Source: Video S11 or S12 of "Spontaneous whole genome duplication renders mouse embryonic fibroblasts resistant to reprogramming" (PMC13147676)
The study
The authors culture primary mouse embryonic fibroblasts (MEFs), in which some cells have two nuclei and a doubled genome, and ask how genome doubling relates to reprogramming into induced pluripotent stem cells, and whether p38 and p53 play a part.

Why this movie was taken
It belongs to the p53 knockdown experiment. MEFs carrying the Oct4-GFP reporter received retroviruses for Sox2, Klf4 and Oct4, then iCD1 reprogramming medium. Cells that became binucleated during the infection window were followed, with p53 shRNA or in the matching control; which of the two this file shows is unsure. H2B-mCherry (red-orange) marks nuclei; Oct4-GFP (green) reports cells turning on Oct4. Single panel, phase contrast with fluorescence overlaid. The printed clock runs from 0d 22h to 8d 3h, about 1 h per frame; its zero point is not stated. Scale bar 300 µm.

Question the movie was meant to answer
What happens to a cell that becomes binucleated, and to any progeny, during reprogramming, and does Oct4-GFP appear in them?

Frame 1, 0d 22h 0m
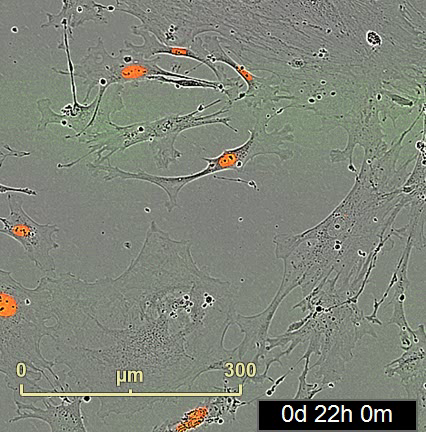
Primary fibroblasts are being pushed toward pluripotency here. Retroviral Sox2, Klf4 and Oct4 must open silenced genes and dismantle the fibroblast program, and iCD1 medium supports that change. Oct4-GFP should report the cell's own Oct4 regulatory sequences switching on, rather than the viral Oct4, so it normally appears late and in few cells. A fibroblast usually divides into two mononucleate daughters. If cytokinesis fails after the chromosomes separate, one cell keeps both nuclei and a doubled genome. In other systems, p53 often arrests such cells, so the experiment asks whether they can divide again and reprogram, and whether losing p53 changes that.

At this point the population is still fibroblastic: the cells are sparse, flat or spindle-shaped, with long protrusions and no compact colonies. H2B-mCherry marks only some of them. The central elongated cell has a single smooth oval nucleus with dark, histone-poor nucleoli, so it is in interphase, and I see no clearly binucleated labelled cell yet. The broad, very spread cells may be aged or already polyploid, but shape alone cannot show this. The irregular nuclear signal at the lower edge is ambiguous. No cell shows distinct Oct4-GFP; the faint haze ignores cell borders and is probably background.

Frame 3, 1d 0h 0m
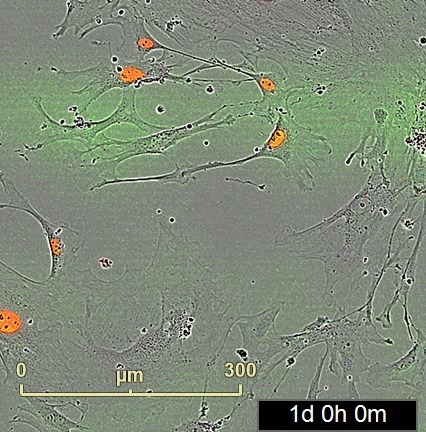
The fibroblasts are still migrating rather than dividing. The central cell advances along its broad lamella, and its nucleus moves some 50–60 µm relative to nearby substrate debris at a similar pace in both hours. Its tail stays anchored and is drawn into a long, thin strand while a side protrusion withdraws. Actin polymerisation is probably pushing the front outward while myosin contraction pulls the nucleus forward faster than the rear adhesions release. So the viral factors have not yet abolished this mesenchymal behaviour.

Two smaller labelled cells above it move apart, and their slender nuclei become rounder, probably as the spindle-shaped bodies squeeze them less. Every clearly visible labelled nucleus remains single and in interphase, with no rounding or chromosome condensation. The ambiguous lower-edge nucleus has left view, so its fate is unknown.

I see no Oct4-GFP activation: the stronger haze covers bare substrate as well as cells, which marks it as background.

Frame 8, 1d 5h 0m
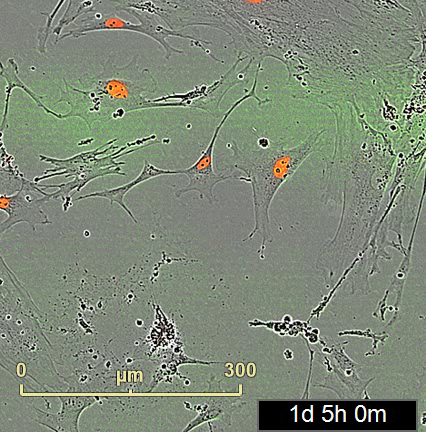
Some fibroblasts are now dying while others keep migrating. Within the first hour, the very broad unlabelled cell below the centre contracts into a granular mass, leaving a web of retraction fibres that breaks into debris. Another unlabelled cell nearby later shrivels into beaded, bleb-like fragments. This sequence suits apoptosis, probably from infection or reprogramming stress. Without H2B-mCherry, however, I cannot see chromatin condense, and p53's role cannot be judged.

The central labelled cell parts from its long strand by about 1d 3h, then turns partly back. My earlier reading of that strand as a simple anchored tail needs correcting: it now sends out its own protrusions, so it may be a severed cytoplasmic fragment or a separate unlabelled cell. The smaller labelled cell travels roughly 140 µm, and its nucleus narrows as the body stretches, then widens again, consistent with mechanical squeezing.

The labelled nuclei I can follow stay single, with no mitosis, and no cell shows Oct4-GFP above background.

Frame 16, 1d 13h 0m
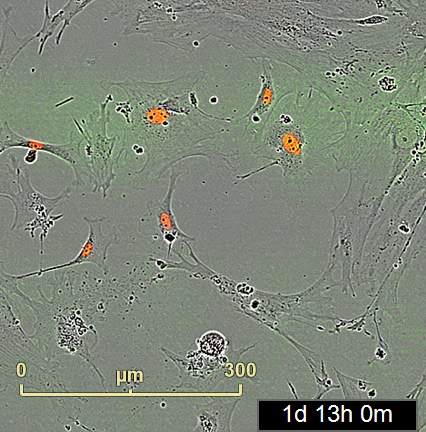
The first probable division of the movie occurs at the left edge, so not every fibroblast has left the cell cycle. Between 1d 5h and 1d 6h the labelled cell there contracts and its nucleus becomes compact. By 1d 8h two smaller H2B-mCherry nuclei are present, each in its own respreading cell, and they migrate apart. This fits successful cytokinesis, although I do not see the chromosomes separate, and a neighbour crawling in remains possible.

The upper labelled cell crawls steadily about 230 µm, so motility remains fully fibroblastic. By 1d 8h the small central cell has left the end of its long process behind as an anucleate, still-protruding fragment, which makes severing a more credible origin for the earlier strand.

Dark bodies now sit on several living cells, and an unlabelled cell spreads where I described shrivelling. Neighbours may be picking up apoptotic remains, or that cell may have recovered. I see no binucleated labelled cell and no Oct4-GFP above background.

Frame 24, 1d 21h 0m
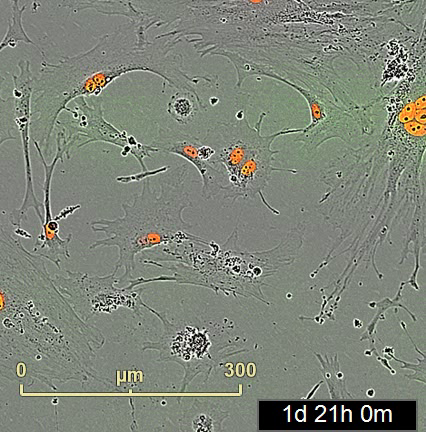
Two neighbouring fibroblasts now become binucleated by dividing their chromosomes without dividing the cell, and a third probably by fusion. The broad cell on the right rounds up by 1d 16h with its H2B-mCherry already in two masses; an hour later it has respread as one cell with two touching nuclei. The upper-left broad cell is rounded at 1d 17h and has two nuclei by 1d 18h. Neither shows an internal border at 1d 21h, although tightly abutting daughters cannot be fully excluded. Hourly frames cannot show whether a furrow regressed or never formed. Each is presumably now tetraploid, and if p53 is intact it may arrest them.

Below them, a small labelled cell reaches what looks like a very thin unlabelled cell. At 1d 15h one contracted granular mass holds its nucleus, and this respreads as a single broad cell. From about 1d 18h a second nucleus appears beside the bright one, with only about a fifth of its H2B-mCherry at 1d 21h. Sister nuclei should be labelled alike, so fusion fits better than failed cytokinesis, though an engulfed or overlapping nucleus is possible.

A giant cell with five or more clustered nuclei enters from the right, its origin unseen. No cell shows Oct4-GFP above background.

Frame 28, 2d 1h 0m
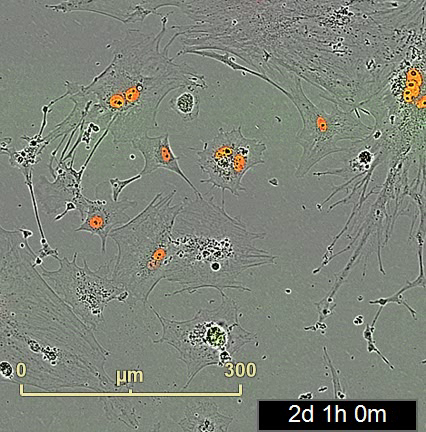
Both cells that failed cytokinesis remain undivided in interphase, four hours on. Each pair of H2B-mCherry nuclei shows dark nucleoli, and no border forms between them. The central cell draws in at 1d 23h, then respreads with the same two nuclei, so this is contraction rather than mitosis. Granules gather beside its nuclei, perhaps vesicles drawn toward the centrosomes. This strengthens the failed-cytokinesis reading, but hours of interphase cannot distinguish p53 arrest from an ordinary G1. The probably fused cell below also keeps its bright and dim nuclei side by side.

In the giant cell on the right, the nuclei rearrange from hour to hour, so they are separate nuclei rather than lobes, probably more than four. Its margin retracts, leaving branching fibres.

At the left, an unlabelled elongated cell collapses to a beaded thread, probably dying. A speckled GFP-channel signal appears by 2d 0h in a compact granular body on the lower unlabelled cell. Since it does not fill the cell, autofluorescent dead or engulfed material is likelier than Oct4-GFP activation.

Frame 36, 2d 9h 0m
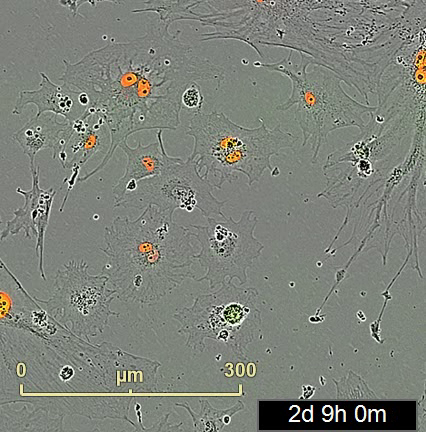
Both cells that failed cytokinesis remain binucleated in interphase, about 15 h after mitosis. The upper pair of nuclei drifts apart and comes back together without condensing. That makes p53 arrest more plausible, but a long tetraploid G1 still fits. The central cell gathers large vacuoles beside its nuclei, probably engulfed debris or stressed endolysosomes.

The granular unlabelled cell below them becomes two between 2d 6h and 2d 8h. A thin bridge joins the two bodies, then parts by 2d 9h. This may be a quick division or a cell pulled apart by traction, since no rounding is seen and its nuclei are unlabelled. Just left of it, the probably fused cell still holds unequal nuclei, but the dim one climbs from about a third to about half of its partner's H2B-mCherry signal. Newly made tagged histone in a shared cytoplasm would do this, so fusion gains support over engulfment.

The anucleate fragment shrivels, as expected without a nucleus. At the left, spread unlabelled cells now lie where I inferred death, so recovery or replacement is possible. GFP-channel signal stays confined to granular bodies and vacuole-rich regions, not convincing Oct4-GFP.

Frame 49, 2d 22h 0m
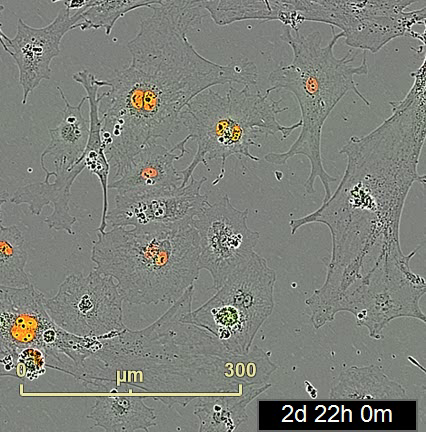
Both cells that failed cytokinesis still have two interphase nuclei about 29–30 h after mitosis, longer than a typical MEF cycle. A durable tetraploid arrest, with p53 as one candidate cause, is now more plausible, but slow cycling or genome replication without mitosis remains possible. The upper cell's nuclei press together by 2d 20h, probably drawn in by the cytoskeleton, and stay distinct.

The lower cell's two nuclei circle each other, and the dim one reaches about 70% of its partner's H2B-mCherry signal by 2d 13h before granules partly obscure it. A digested nucleus should lose label rather than gain it, so engulfment now looks unlikely and fusion likelier.

At the left, a giant cell brings in a nucleus about 40 µm across with several nucleoli, suggesting polyploidy, though two overlapping nuclei are possible. Beside it, a granular body with patchy H2B-mCherry looks like dead-cell remains.

The GFP-channel signal stays in its granular body; a separate unlabelled nucleus lies beside it, supporting autofluorescent debris over Oct4-GFP.

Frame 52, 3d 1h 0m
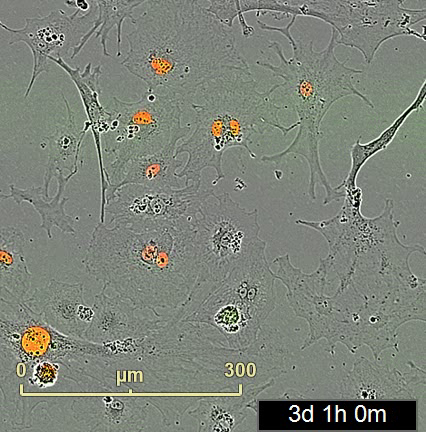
The upper binucleated fibroblast has very probably re-entered mitosis and divided about 29 h after its failed cytokinesis, so my suggestion of durable arrest looks wrong for this cell. Its nuclei lie side by side at 2d 22h, but by 2d 23h two compact H2B-mCherry masses sit about 40 µm apart along a perpendicular axis. By 3d 1h they are about 75 µm apart in separately bordered cells. Two nuclei sharing one spindle could yield two mononucleate tetraploid daughters. Condensation fell between frames, though, so delayed splitting without mitosis remains possible. Division alone does not reveal p53 status.

The central cell keeps both interphase nuclei, so the two fates diverge. At lower left, an unlabelled cell contracts onto retraction fibres, then respreads as two granular regions, probably another division. The giant nucleus there now has one round outline, favouring a single polyploid nucleus. Two unlabelled nuclei, not one, flank the GFP-channel granules; no convincing Oct4-GFP appears.

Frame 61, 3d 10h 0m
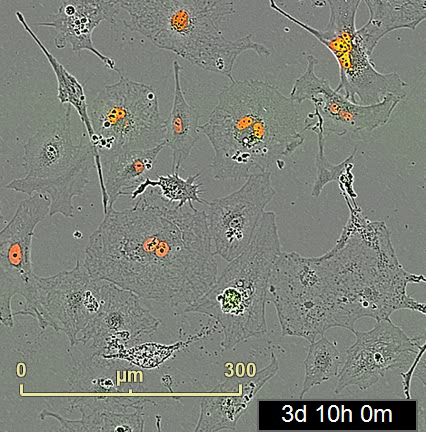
Doubled and ordinary fibroblasts now coexist with different cycling fates. The central cell keeps two interphase nuclei roughly 40 h after failing cytokinesis, strengthening the case for arrest there. The probable daughters of the other binucleated cell both survive with no second mitosis seen; the upper one crawls about 65 µm away. Below them, a small labelled cell gives two smaller H2B-mCherry nuclei between 3d 4h and 3d 6h. They end in separate bodies, one spindle-shaped, which fits normal cytokinesis.

The labelled cell at right enters mitosis and probably fails to split, the third such failure here. It has one nucleus at 3d 8h, is rounded with two separate H2B-mCherry masses at 3d 9h, and by 3d 10h has respread as one body holding both nuclei, though newly divided daughters could still abut.

At lower left, the dead body presses onto the giant polyploid cell and loses its bright halo, suggesting engulfment. By 3d 10h that nucleus is out of view while its tail remains as a granular fragment, so tail rupture and recoil is likelier than death. A multinucleate giant enters at upper right, and an unlabelled cell collapses into spikes, perhaps dying. No convincing Oct4-GFP appears.

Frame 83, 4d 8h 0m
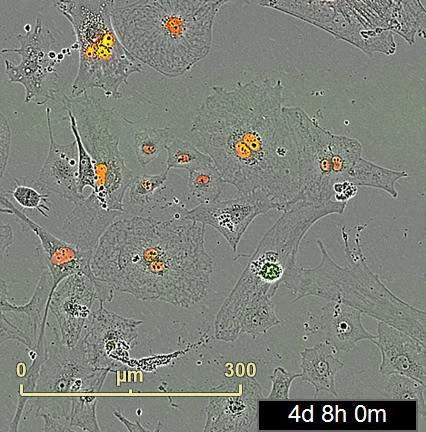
A small mononucleate fibroblast lineage is cycling fast while the binucleated cells beside it stay undivided. The spindle-shaped sister rounds up at 3d 17h with its H2B-mCherry in a bar, a metaphase plate, and by 3d 21h its two daughters are joined by a thin strand. The other sister becomes two by 4d 1h despite dead-cell material pressed against it. Two cells have become four small neighbours about 12–20 h after the previous division. In other work, fast cycling with shrinking cell size marks early reprogramming responders, so these are plausible candidates, no more.

The central cell keeps two interphase nuclei about 63 h after failing cytokinesis, and its vacuoles largely disperse. The right-hand cell keeps both nuclei for 22 h without a border, supporting failed cytokinesis there too. The multinucleate giant crawls over 300 µm, so extra nuclei have not stopped migration.

The spiky cell rounds, blisters and disappears, confirming its death; a broad unlabelled cell collapses into a shrinking granular mass. GFP-channel signal remains in the granular body, with haze crossing bare substrate, not convincing Oct4-GFP.

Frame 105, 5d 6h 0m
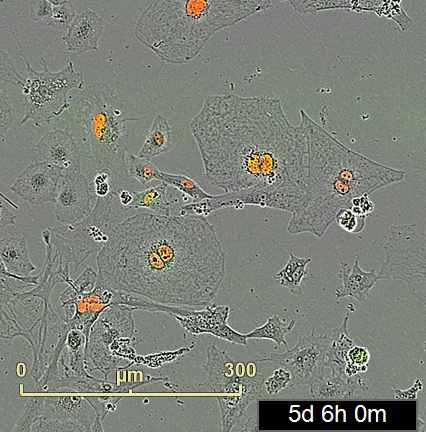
One small mononucleate cell has probably begun switching on Oct4-GFP, the first credible candidate here. It is one of the four cells from the earlier divisions: its H2B-mCherry nucleus takes on a GFP contribution by about 5d 2h, and by 5d 6h GFP fills the body to its borders. Its three relatives stay near background, so cells of similar history diverge, as expected if the endogenous locus opens by chance. Autofluorescence remains possible, because dead-cell fragments touch this cell, so persistence must be checked.

All four remain undivided for over 24 h, weakening my account of sustained fast cycling. The central broad cell keeps two interphase nuclei about 85 h after failing cytokinesis; they rotate without condensing. The right-hand pair also persists. Neither shows convincing Oct4-GFP.

Below, an unlabelled cell appears as paired round bodies at 5d 2h, probably dividing. The slender unlabelled cell at left is replaced by blistered bodies by 5d 6h, suggesting apoptosis. The old granular GFP body stays compact while carried along, still fitting debris.

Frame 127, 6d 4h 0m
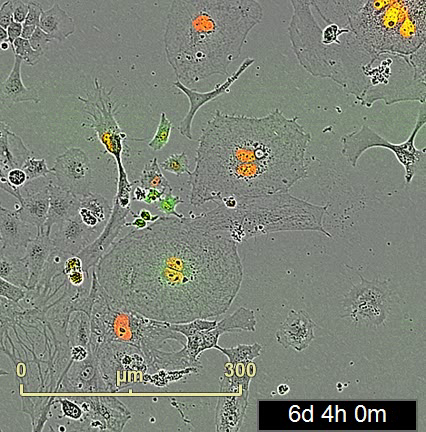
The first Oct4-GFP candidate now looks genuine: GFP persists, brightens through the cytoplasm, and is inherited when the cell rounds at 5d 16h and becomes two by 5d 17h. The pair forms a tight, straight contact, as expected of cells turning epithelial. By 6d 4h four small GFP-bearing bodies replace it, either from another rapid division or, for the dark shrunken ones, early death. A relative becomes two by 5d 11h, and both daughters later gain GFP, so its background level meant delay. A third relative touching the pair stays without GFP. The spindle-shaped one is not lost quietly: it rounds into two bodies at 5d 18h, respreads as two nucleated cells at 5d 19h, and only one dense body remains by 5d 21h. So relatives of one origin activate, lag or die after dividing.

The right-hand binucleated cell, which never divided or gained GFP, collapses between 5d 21h and 5d 22h; a granular H2B-mCherry-bearing body lies nearby, suggesting apoptosis. The other two broad binucleated cells stay undivided. Around the lower one's nuclei GFP rises from about 5d 21h while the upper one's stays at background, possibly Oct4 activation without division, though autofluorescence could contribute.

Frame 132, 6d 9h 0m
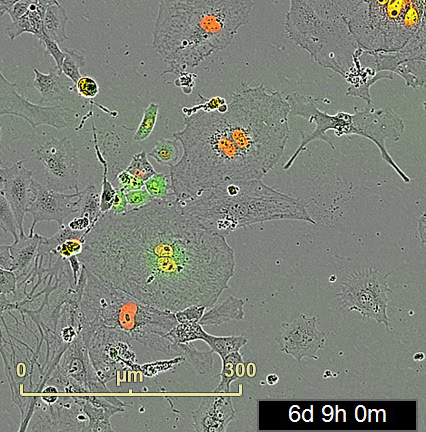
The Oct4-GFP lineage has completed another division and is assembling a small colony. The two dark, shrunken GFP bodies flatten within an hour and keep their signal, so I was wrong to suspect early death; they were more likely rounded daughters respreading after mitosis. Four GFP-bearing cells then draw together, and their broad, close contacts by 6d 9h fit strengthening epithelial adhesion. Dead-cell material clings to one of them, so its health is less certain. Two GFP-bearing relatives remain separate.

The two broad binucleated cells stay in interphase: the upper pair of nuclei rotates as granules ring it, without condensation. GFP in the lower cell persists but hugs its nuclei. Thicker cytoplasm there could concentrate true reporter, yet lysosomal autofluorescence remains possible.

The long labelled cell at left, the lower of the two daughters of the first binucleated cell to divide, rounds up, thins its tail until it breaks, and ends as a granular ball, probably dying. It outlived that division by more than three days without a second mitosis or distinct Oct4-GFP. The unlabelled branched cell above the upper binucleated cell has vanished by 6d 7h, leaving beaded remains nearby, consistent with death.

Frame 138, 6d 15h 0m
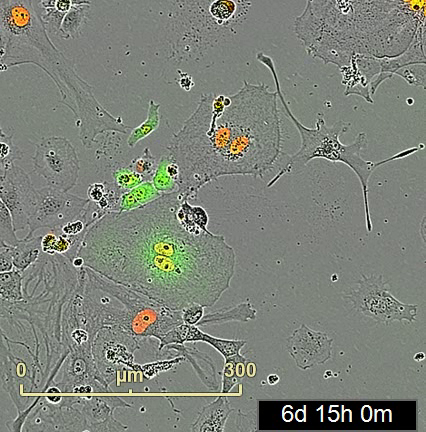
The lower binucleated cell probably is switching on Oct4-GFP without dividing. Its GFP rises steadily over six hours, fades smoothly from the nuclei outward, and seems to overlap the H2B-mCherry nuclei, as expected of freely diffusing GFP. The upper binucleated cell is also packed with perinuclear granules yet shows no comparable rise, so my lysosomal-autofluorescence explanation looks weaker. Both cells keep paired interphase nuclei, which suggests that renewed division is not strictly needed to start the reporter, though full pluripotency is unproven.

The mononucleate-derived colony brightens and stays compact without a clear division. Reporter expression does not guarantee survival: the dim, round GFP-bearing relative beside it shrinks abruptly by 6d 12h into a dense body against the colony, probably apoptotic.

The labelled broad cell at the top, sister of the daughter that has just died at left, rounds up between 6d 11h and 6d 12h and stays granular for three hours, favouring death over mitosis. So both progeny of the first binucleated cell to divide are lost, three and a half days after that division at most, without dividing again or showing Oct4-GFP. The unlabelled cell between the binucleated pair collapses within the last hour, probably also dying.

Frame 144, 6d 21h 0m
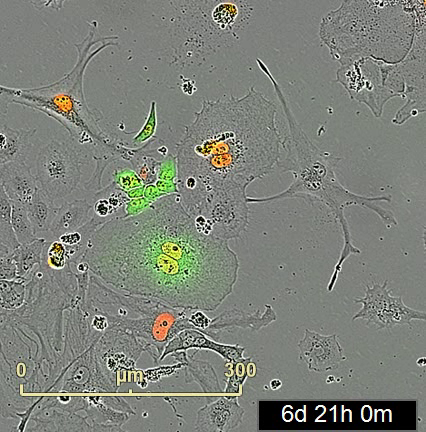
The mononucleate-derived colony is still cycling quickly: two neighbouring Oct4-GFP cells divide almost together around 6d 19h. One has become two small round bodies while the other is a single dark sphere; within two hours all have respread, and four GFP-bearing cells have become about six, packed along straight contacts. The previous division was about 15–16 h earlier, so near-synchrony probably reflects shared timing between recent relatives. Each briefly loses its flat contacts to divide, then rebuilds them. The separate spindle-shaped relative keeps its GFP but does not divide.

Reporter activation and proliferation remain uncoupled in the lower binucleated cell, which keeps GFP and paired interphase nuclei about five days after becoming binucleated, probably by fusion. The upper one's nuclei rotate as its string of engulfed, H2B-bearing material folds in beside them, probably by transport toward the centrosomes.

I was wrong that the unlabelled cell between them was dying: it respreads within two hours, leaving granular debris. The rounded cell at the top stays shrunken, supporting death.

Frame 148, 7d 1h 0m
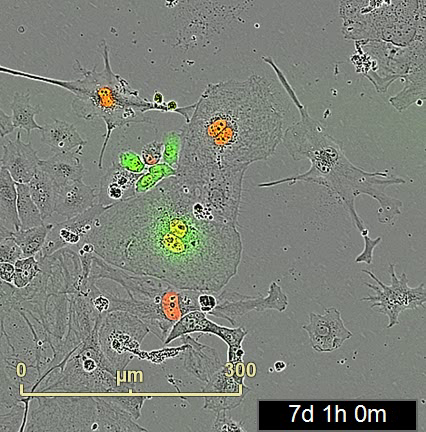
The Oct4-GFP colony is now losing cells almost as quickly as it made them. By 6d 23h, two of its six small GFP-bearing members have shrunk into dense spheres, one on each side, only about four hours after the last divisions. That is too soon for another mitosis, so apoptosis is likely, perhaps of daughters damaged in division. By 7d 1h both are gone, leaving four well-spread cells. The spindle-shaped relative also collapses, becoming two dark GFP-bearing beads that have not respread after two hours; death is likelier than division, though similar bodies misled me before.

At the left, an unlabelled broad cell pulls into two bodies on retraction fibres at 7d 0h, and two spread cells follow, fitting successful cytokinesis.

Much loose debris disappears in the last hour, probably during a medium change. The H2B-bearing string beside the upper binucleated cell goes too, so it probably lay on the surface, not engulfed as I said. Both binucleated cells remain undivided, and the lower keeps its GFP.

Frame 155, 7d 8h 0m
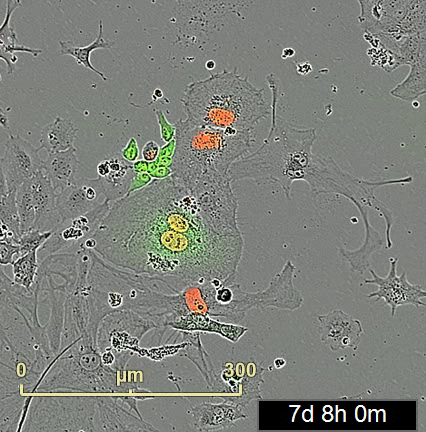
The upper binucleated fibroblast has re-entered the cycle and very probably divided. Its paired interphase nuclei persist to 7d 5h; by 7d 6h the cell has contracted around one compact H2B-mCherry mass, and at 7d 7h two separated nuclei lie in respreading bodies with a border between them. Each new nucleus is about 40 µm long, with roughly one and a half times the area of either previous one, and has lost the large dark nucleoli. This fits both genomes sharing one spindle, yielding two mononucleate, probably tetraploid daughters, so long interphase was not permanent arrest. Neither daughter shows Oct4-GFP. The lower binucleated cell keeps it without dividing, though dimmer than at 6d 22h, so cycling and reporter activation come apart in both directions.

The Oct4-GFP colony rebounds from four to about eight cells. Two round up and split at 7d 2h and others at 7d 5h and 7d 6h, all respreading within about an hour. The colony's earlier spheres stayed dense for two frames and then vanished, so apoptosis still fits them. The two detached beads never respread and lose GFP, supporting their death.

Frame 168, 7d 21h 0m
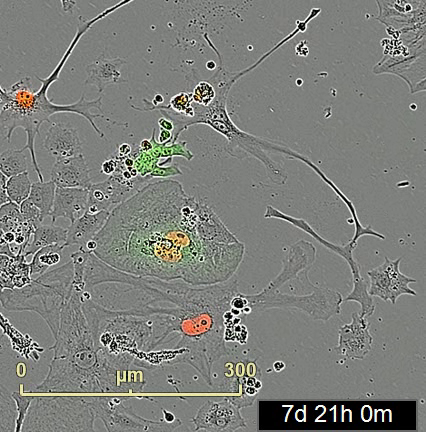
Completing division did not save the upper binucleated cell's progeny: both probable tetraploid daughters die almost together, about 4–5 h after separating. At 7d 11h each is still spread with a nucleus; by 7d 12h only two granular, H2B-mCherry-bearing bodies remain, and they never respread. Such synchrony suggests damage inherited from a faulty mitosis, such as chromosome missegregation or DNA damage. Apoptosis is likely, but whether p53 drives it cannot be read here. Neither shows distinct Oct4-GFP before dying.

The lower binucleated cell stays undivided, but its GFP falls to about half of its peak. The colony's GFP dims too, less strongly, while a neighbour's H2B-mCherry holds steady, so weaker reporter expression, GFP bleaching or flattening could all contribute. Its granules move in between the nuclei and seem to indent them, fitting phagosomes carried to the centrosomes.

The Oct4-GFP colony both divides and loses cells. One member splits at 7d 13h; from 7d 15h the GFP-negative, H2B-mCherry-bearing relative embedded in the colony breaks into fragments, and small dense bodies collect at the lower edge without respreading. Its detached neighbour becomes a dark bead by 7d 19h, favouring death; the upper member's two small bodies at 7d 21h remain ambiguous. The granular elongated cell below also fragments.

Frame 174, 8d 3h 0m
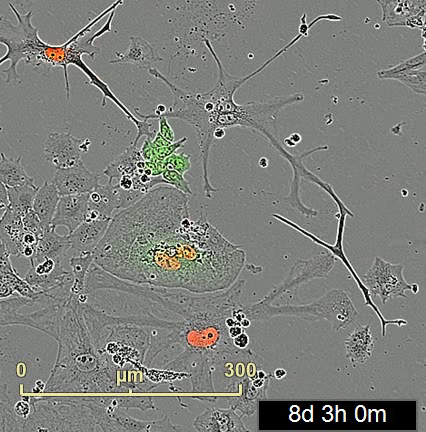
The Oct4-GFP colony recovers its compact form rather than dying back. The two small bodies at its upper edge flatten into elongated GFP-bearing cells by 7d 22h, so they were probably daughters respreading after mitosis. Its members then draw in their arms and close most of the gap between them by 8d 1h, fitting renewed cell-cell adhesion, though dead-cell remains still cling to one side. Its GFP is only about 60% as bright as at 6d 18h, so recovery of shape is not recovery of signal.

The lower binucleated cell ends the movie undivided, over six days after becoming binucleated. Its interphase nuclei shift apart around the granules while weak GFP, about a third of its peak, persists, so its reporter is neither recovering nor clearly lost. The remains of the other cell's probable tetraploid daughters stay granular until they vanish with other loose debris at 8d 3h, confirming death.

The labelled branched cell crawls about 70 µm and extends a process to the colony without visible GFP. Here, sustained reporter expression with proliferation appears only in the mononucleate-derived lineage; p53's role remains unresolved without the matching condition.

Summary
Reprogramming factors act here on a mixed fibroblast population, and cells of different ploidy cycle, switch on Oct4-GFP and die at different rates. Until about 1d 13h the fibroblasts mainly crawl, and a few probably die. Three mononucleate cells round up and respread with two nuclei, best explained by failed cytokinesis: the central one at 1d 16–17h, the upper-left one at 1d 17–18h and the right-hand one at 3d 9–10h. The upper-left one divides at about 2d 23h; its daughters survive undivided for over three days, then both probably die at 6d 4–12h. The central one divides at 7d 6–7h and both daughters die by 7d 12h. The right-hand one dies undivided at about 5d 22h. A fourth, lower binucleated cell arises between 1d 15h and 1d 21h, probably by fusion, and never divides. Meanwhile small mononucleate cells divide at 3d 4–6h and again by 4d 1h. One gains Oct4-GFP around 5d 2h, and its lineage builds a compact colony despite losses, still present at 8d 3h.

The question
The movie answers partly. Cells that became binucleated by failed cytokinesis stayed undivided for 29 h to over five days, then divided into two mononucleate, probably tetraploid cells (twice) or died (once). All four such daughters died without distinct Oct4-GFP or a second division. Only the undivided, probably fused lower cell gained probable Oct4-GFP (5d 21h onward, peaking about 6d 14–22h), falling to about a third by the end. The lasting Oct4-GFP colony came from mononucleate cells, though it too dimmed by about 40% after 6d 18h. In other work, wild-type MEFs arrested after drug-induced cytokinesis failure and p53-null MEFs did not, but the authors blamed the treatment rather than tetraploidy (PMC554097). Ploidy was not measured, so p53's role cannot be judged from this single movie of uncertain condition.

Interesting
1. The small lineage has H2B-mCherry nuclei at 4d 8h, but its Oct4-GFP colony shows almost none by 8d 3h, while a GFP-negative relative inside it kept label until it died at about 7d 15h. Pluripotent cells silence retroviral reporters (human cells, PMC5278432), so silencing is possible if that drives the marker; dilution by division or masking by strong GFP also fits. Moderately sure of the loss; separate channels and transgene RNA would test it.

2. The lower cell's second nucleus carries about a fifth of its partner's H2B-mCherry at 1d 21h, half at 2d 9h, 70% at 2d 13h and an equal share by about 3d 5h. Fusion of a labelled with an unlabelled cell, whose shared cytoplasm then supplied both nuclei, explains this. Fairly confident, although the fusion itself fell between frames; mixing two differently labelled populations would test it. If so, the only doubled cell to show the reporter did not double its genome by failed cytokinesis.

3. The central cell's daughters die within the same hour, 4–5 h after mitosis, whereas the upper-left cell's daughters die more than three days after theirs. Inherited chromosome missegregation or DNA damage could explain the fast pair, and slow stress or prolonged arrest the other. Fairly sure of the timing, unsure of the cause; faster chromosome imaging with caspase and DNA-damage reporters, with and without p53, would test it.

